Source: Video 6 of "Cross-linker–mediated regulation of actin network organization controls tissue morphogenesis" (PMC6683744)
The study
The authors ask how actin cross-linking proteins affect the organization and contraction of the actomyosin network at the base of forming cells during cellularization, when membrane grows inward between the nuclei of the syncytial embryo.

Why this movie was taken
It compares the shape of the basal openings in four living embryos: control (top left), bnk-/- mutant lacking the Bottleneck protein (top right), Fimbrin knockdown (Fim KD, bottom left) and Cheerio (fly Filamin) knockdown (Cher KD, bottom right). Knockdowns use an anti-GFP nanobody against the YFP-tagged protein. Grayscale is the myosin-II probe Sqh::mCherry, confocal, top view of the basal network. Segmented openings are overlaid in colour by angularity: yellow angular, green round. Panels are matched by furrow ingression depth, not time; the scheme at right gives the depth below the apical surface, 4 µm in the first frame and 16 µm in the last of 7 frames. White scale bars have no stated length.

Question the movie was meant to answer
How do the shape and size of the basal openings compare between genotypes at each ingression depth, and do they change with depth?

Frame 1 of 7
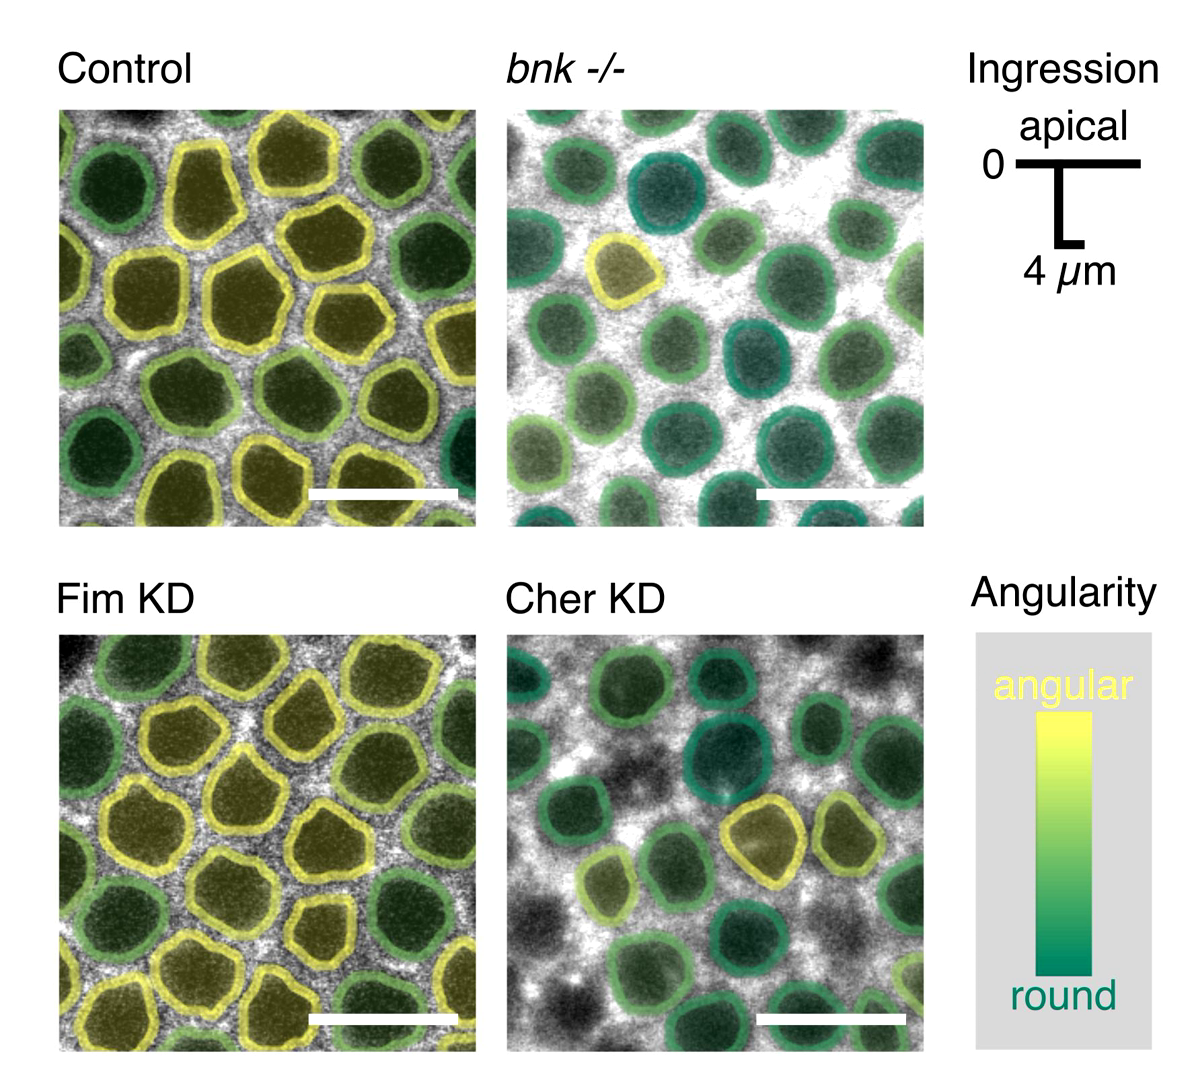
Between the nuclei of the syncytial embryo, each advancing furrow front carries actin and myosin-II that encircle an opening and join neighbouring openings into one network. At this shallow depth the front lies beside the nuclei, so each opening still surrounds a nucleus. From other work, the network is polygonal early, turns into rings at mid-cellularization and then constricts to partly close the cell bases, and Bottleneck and Cheerio are thought to hold that contraction back (PMC8081525). Fimbrin and Cheerio cross-link actin filaments. The experiment asks how losing each protein changes this progression, with embryos matched by furrow depth.

At 4 µm, most central control openings are angular and closely packed, separated by narrow Sqh-labelled borders, as expected for a network pulling on shared edges. Fim KD looks much the same, so Fimbrin depletion has little visible effect at this depth. Without Bottleneck, almost all openings are already round, about 30% smaller in outlined area and set apart by broad myosin-rich regions. Myosin there fills the space between openings rather than concentrating at their edges, so the polygonal network has not formed; early contraction may add to this, but one depth cannot show it. Cher KD openings are also mostly round, with a few angular ones, but their myosin is patchy and several dark gaps remain unsegmented. Here roundness may reflect weak or uneven tension between neighbours.

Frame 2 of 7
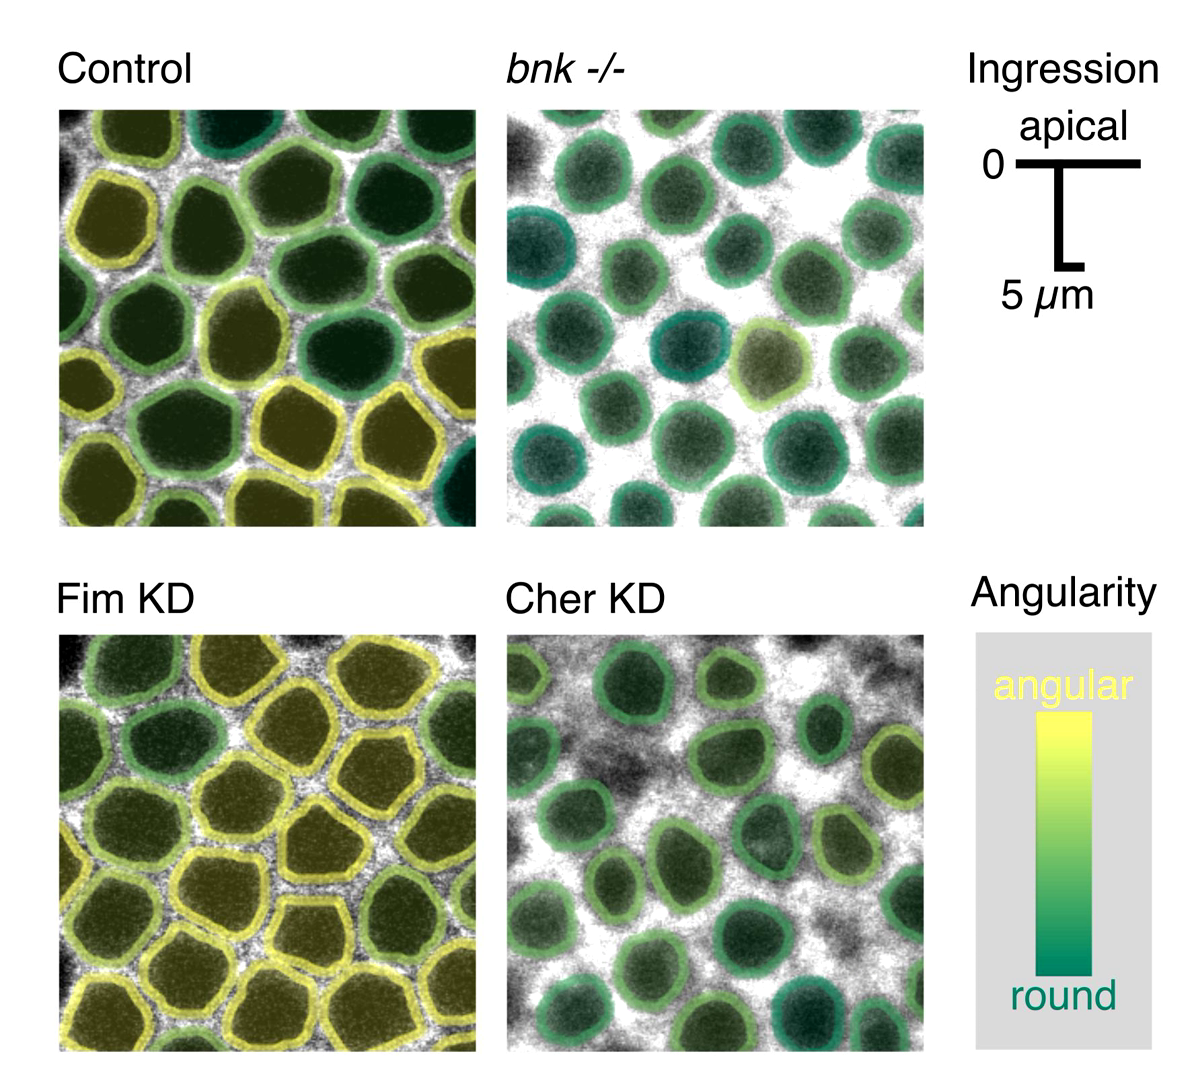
Control furrow fronts are pulling into a tighter network over this micron, and their openings widen rather than constrict. Of the openings that can be followed from 4 µm, nearly all have grown, by about 17% in outlined area, their wavy outlines have smoothed, and the Sqh-labelled borders between them are narrower. Most score as rounder, but a few become more angular. Because the openings enlarge as the borders thin, this rounding probably reflects slack edges being drawn taut as myosin gathers there, not ring constriction.

Fim KD openings widen and pack together almost as much (about 12%) but, on average, do not round, so shared-edge tension evidently still builds with Fimbrin depleted while the angular shape persists. Without Bottleneck, openings also widen a little, by about 11% with several exceptions, yet stay smaller, round and separated by broad myosin. Nothing here suggests active closure.

Cher KD is the only network whose openings do not widen: about half shrink by 7-23% and the rest hold. The most angular one loses its corners. Some formerly unsegmented gaps now have clear borders, suggesting the network is assembling late and unevenly, with myosin still patchy. Openings that stay small without packing into polygons fit poor coupling between neighbours, with some early local constriction also possible.

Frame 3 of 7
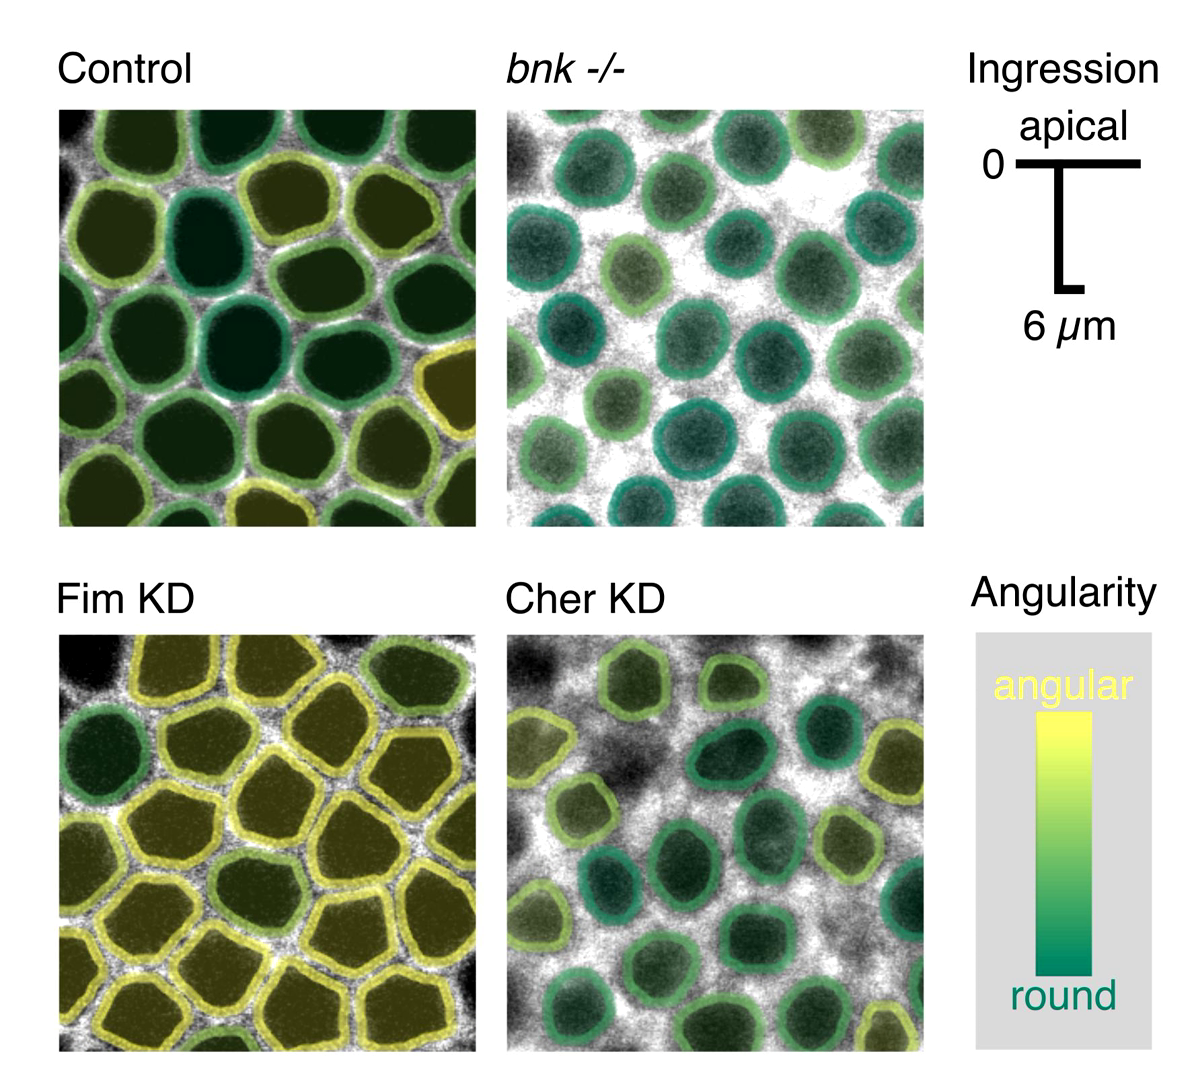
Control and Fim KD networks separate further in shape over this micron. Control openings stay large and tightly packed, with thin Sqh-labelled borders, and the lower angular ones lose their sharpest corners. Two central openings become nearly round while two neighbours become more angular, so the overall softening is modest. Because size barely changes, this still looks like edges being drawn smooth rather than ring constriction.

Fim KD openings instead become more polygonal. Several edges straighten, and formerly rounder openings become angular while only one clearly goes the other way. Tension is therefore still shared between neighbours, though lower Fimbrin may favour the polygonal state.

Without Bottleneck, individual scores and sizes fluctuate, but openings on average remain small, round and widely separated without further closure. Cher KD openings likewise swap scores without a consistent trend. Their patchy myosin and lasting unsegmented gaps still fit uneven coupling, and the lack of shrinkage over this micron offers no support for active constriction here.

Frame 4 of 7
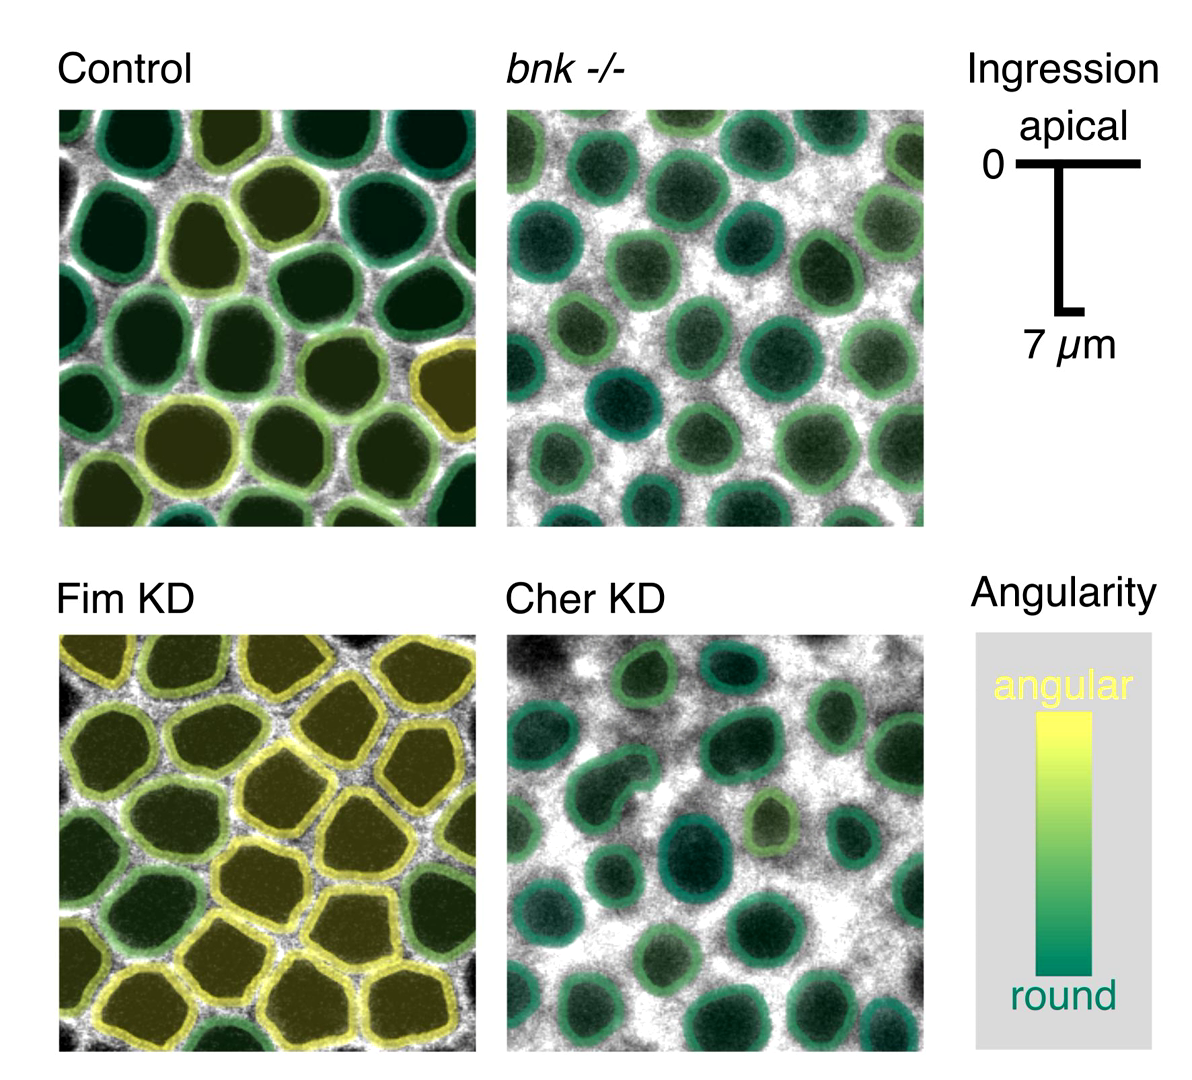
Cher KD changes most over this micron, and its openings begin to close unevenly. Nearly all of the more angular openings become smoother and rounder. Most of those that can be followed shrink, two in the middle of the field by about 40%, while several nearby keep their size. Such different behaviour in neighbours suggests local contraction that is not evenly balanced across the network, and it gives constriction clear support that was missing at 6 µm. Some former dark gaps fill with myosin, though others remain. One opening's outline bends into a bean shape where a gap had been, so either the opening is stretching into a weakly supported region or the segmentation has taken in part of the gap. It still scores as fairly round, so a low angularity score need not mean a circular ring.

Control openings trade scores with little net change, and only a few narrow slightly. In Fim KD, several openings on one side round up while the rest stay polygonal, so the sharpening seen at 6 µm was not a steady trend. Without Bottleneck, openings stay small and round, with as many widening as narrowing and no net closure.

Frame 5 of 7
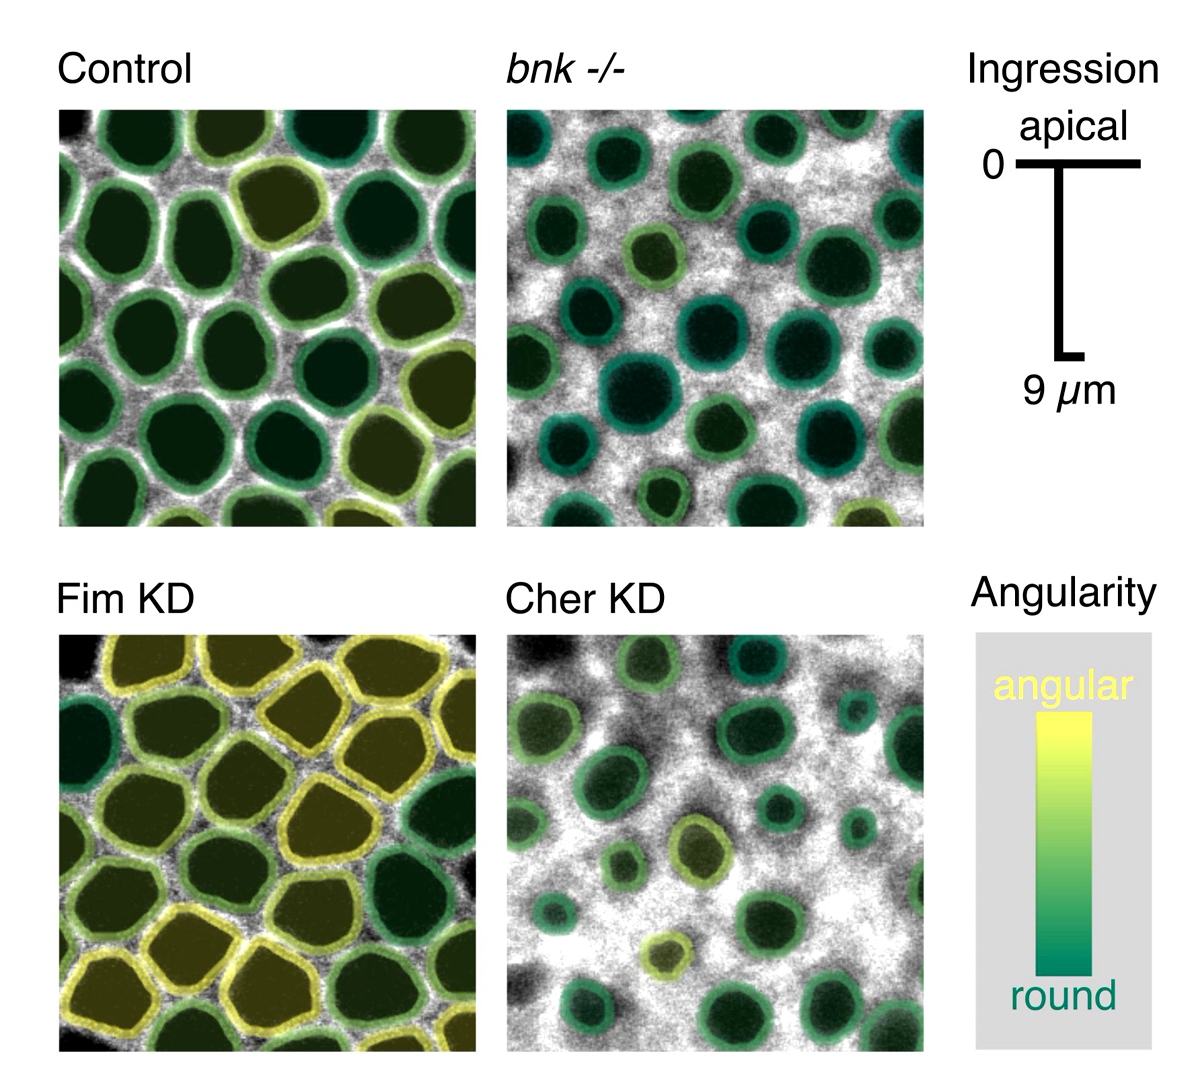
Constriction is now clearest in the Cher KD embryo. Every opening that can be followed narrows, but by very different amounts: the least affected lose about a fifth of their outlined area and several more than half, so wide and small openings now sit side by side. The bean-shaped outline has resolved into a compact oval, and broad myosin fills the spaces between. Contraction is therefore general but uneven, as might follow from poor force balance through a weakly cross-linked network. Several shrinking openings score as more angular, two of them strongly, so closure and rounding need not go together.

Without Bottleneck, most openings also narrow, though three widen, so sizes become less uniform and the earlier plateau was not permanent.

Control openings begin to constrict, by about 11% on average. The clearest narrowing, 11-23%, is in the middle and lower part of the field, where most of the clear rounding also occurs and borders widen. Rounding and the first constriction therefore coincide there, probably an early shift from shared-edge tension toward individual rings. In Fim KD, several central and lower openings soften while one group stays polygonal, with narrow borders and only about 5% size change. Fimbrin loss may delay that transition rather than prevent it. Depth matching does not allow rates to be compared.

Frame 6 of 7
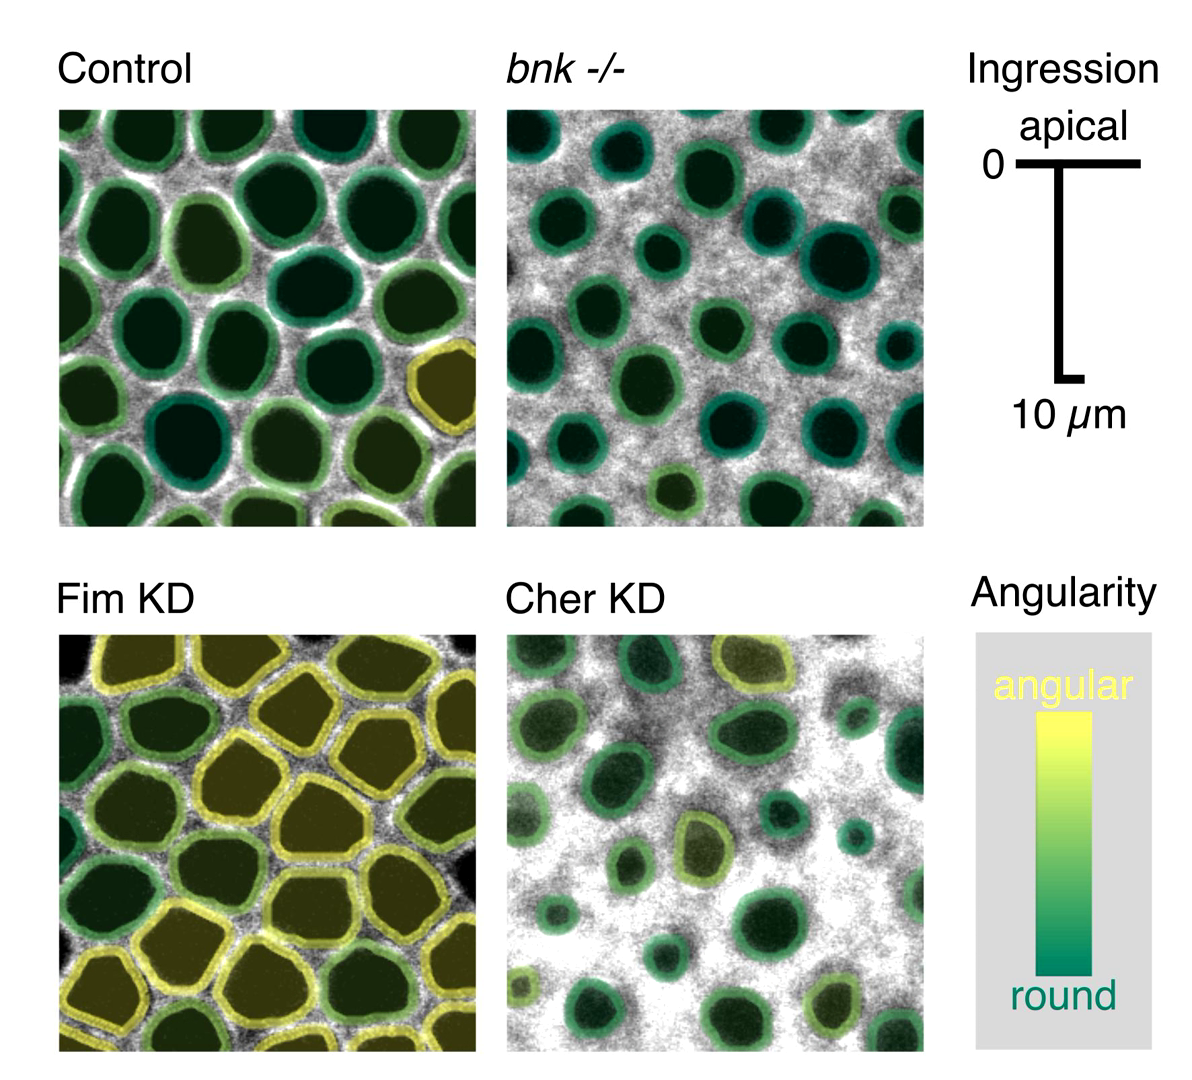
Control and Fim KD networks diverge most clearly in this interval. Control openings continue toward separate rings: a formerly angular one and several others round up, leaving few angular, while sizes barely change. In Fim KD, the softening seen at 9 µm reverses in part. Some central openings and one that had been nearly round regain straight edges and corners, other softened ones stay as they were, and a few on the opposite side keep rounding. Borders stay narrow, so neighbours probably still pull on shared edges. That fits a delayed or patchy transition rather than steady progress.

Without Bottleneck, the larger openings narrow, some by about 30%, while the smaller ones hold or widen slightly, which begins to undo the unevenness that appeared at 9 µm. Myosin between them also looks smoother, perhaps because contraction is more evenly shared across the network.

Cher KD closure largely stalls. The smallest openings stay small, whereas two near the top widen or stretch and a central one flattens on one side, supporting unbalanced forces rather than uniform ring constriction.

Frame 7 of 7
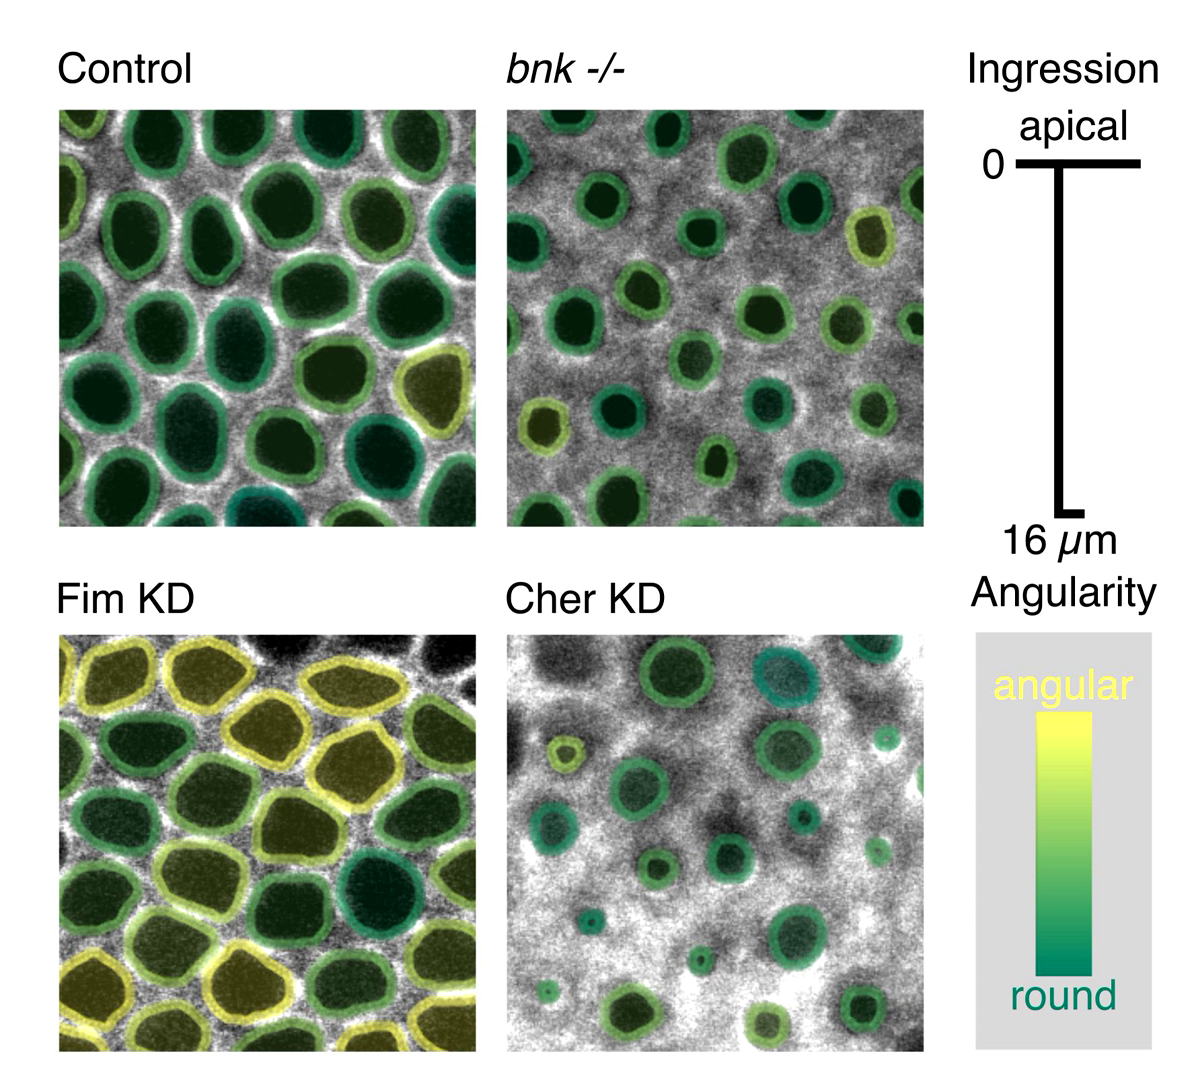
Ring constriction becomes general in control over this longer 6 µm step. Nearly all openings narrow, by about 15% in outlined area, most stay fairly round, and broad myosin-containing regions replace many tight borders, with myosin still concentrated at the edges of the openings; one at the margin stays angular. Much of the control narrowing thus comes after rounding is largely complete.

Fim KD openings narrow by as much as control (about 16%) and separate, and most round up, including one formerly angular opening that becomes almost circular. Many upper and lower ones keep corners. Narrowing evidently does not require full rounding, and lower Fimbrin has not stopped it.

Without Bottleneck, every opening that can be followed narrows, by about a third, and the largest shrink most, making sizes more uniform. Most also score as less round, one large round opening becoming small and clearly angular. Because broad myosin separates the openings, this late angularity need not mean renewed shared-edge tension.

Cher KD closure resumes: all but one of the followed openings narrow, the smallest nearly shut and the flattened one becomes a small, round opening, while several neighbours remain comparatively wide. Individual rings evidently contract without much Cheerio, but force is probably poorly balanced between them.

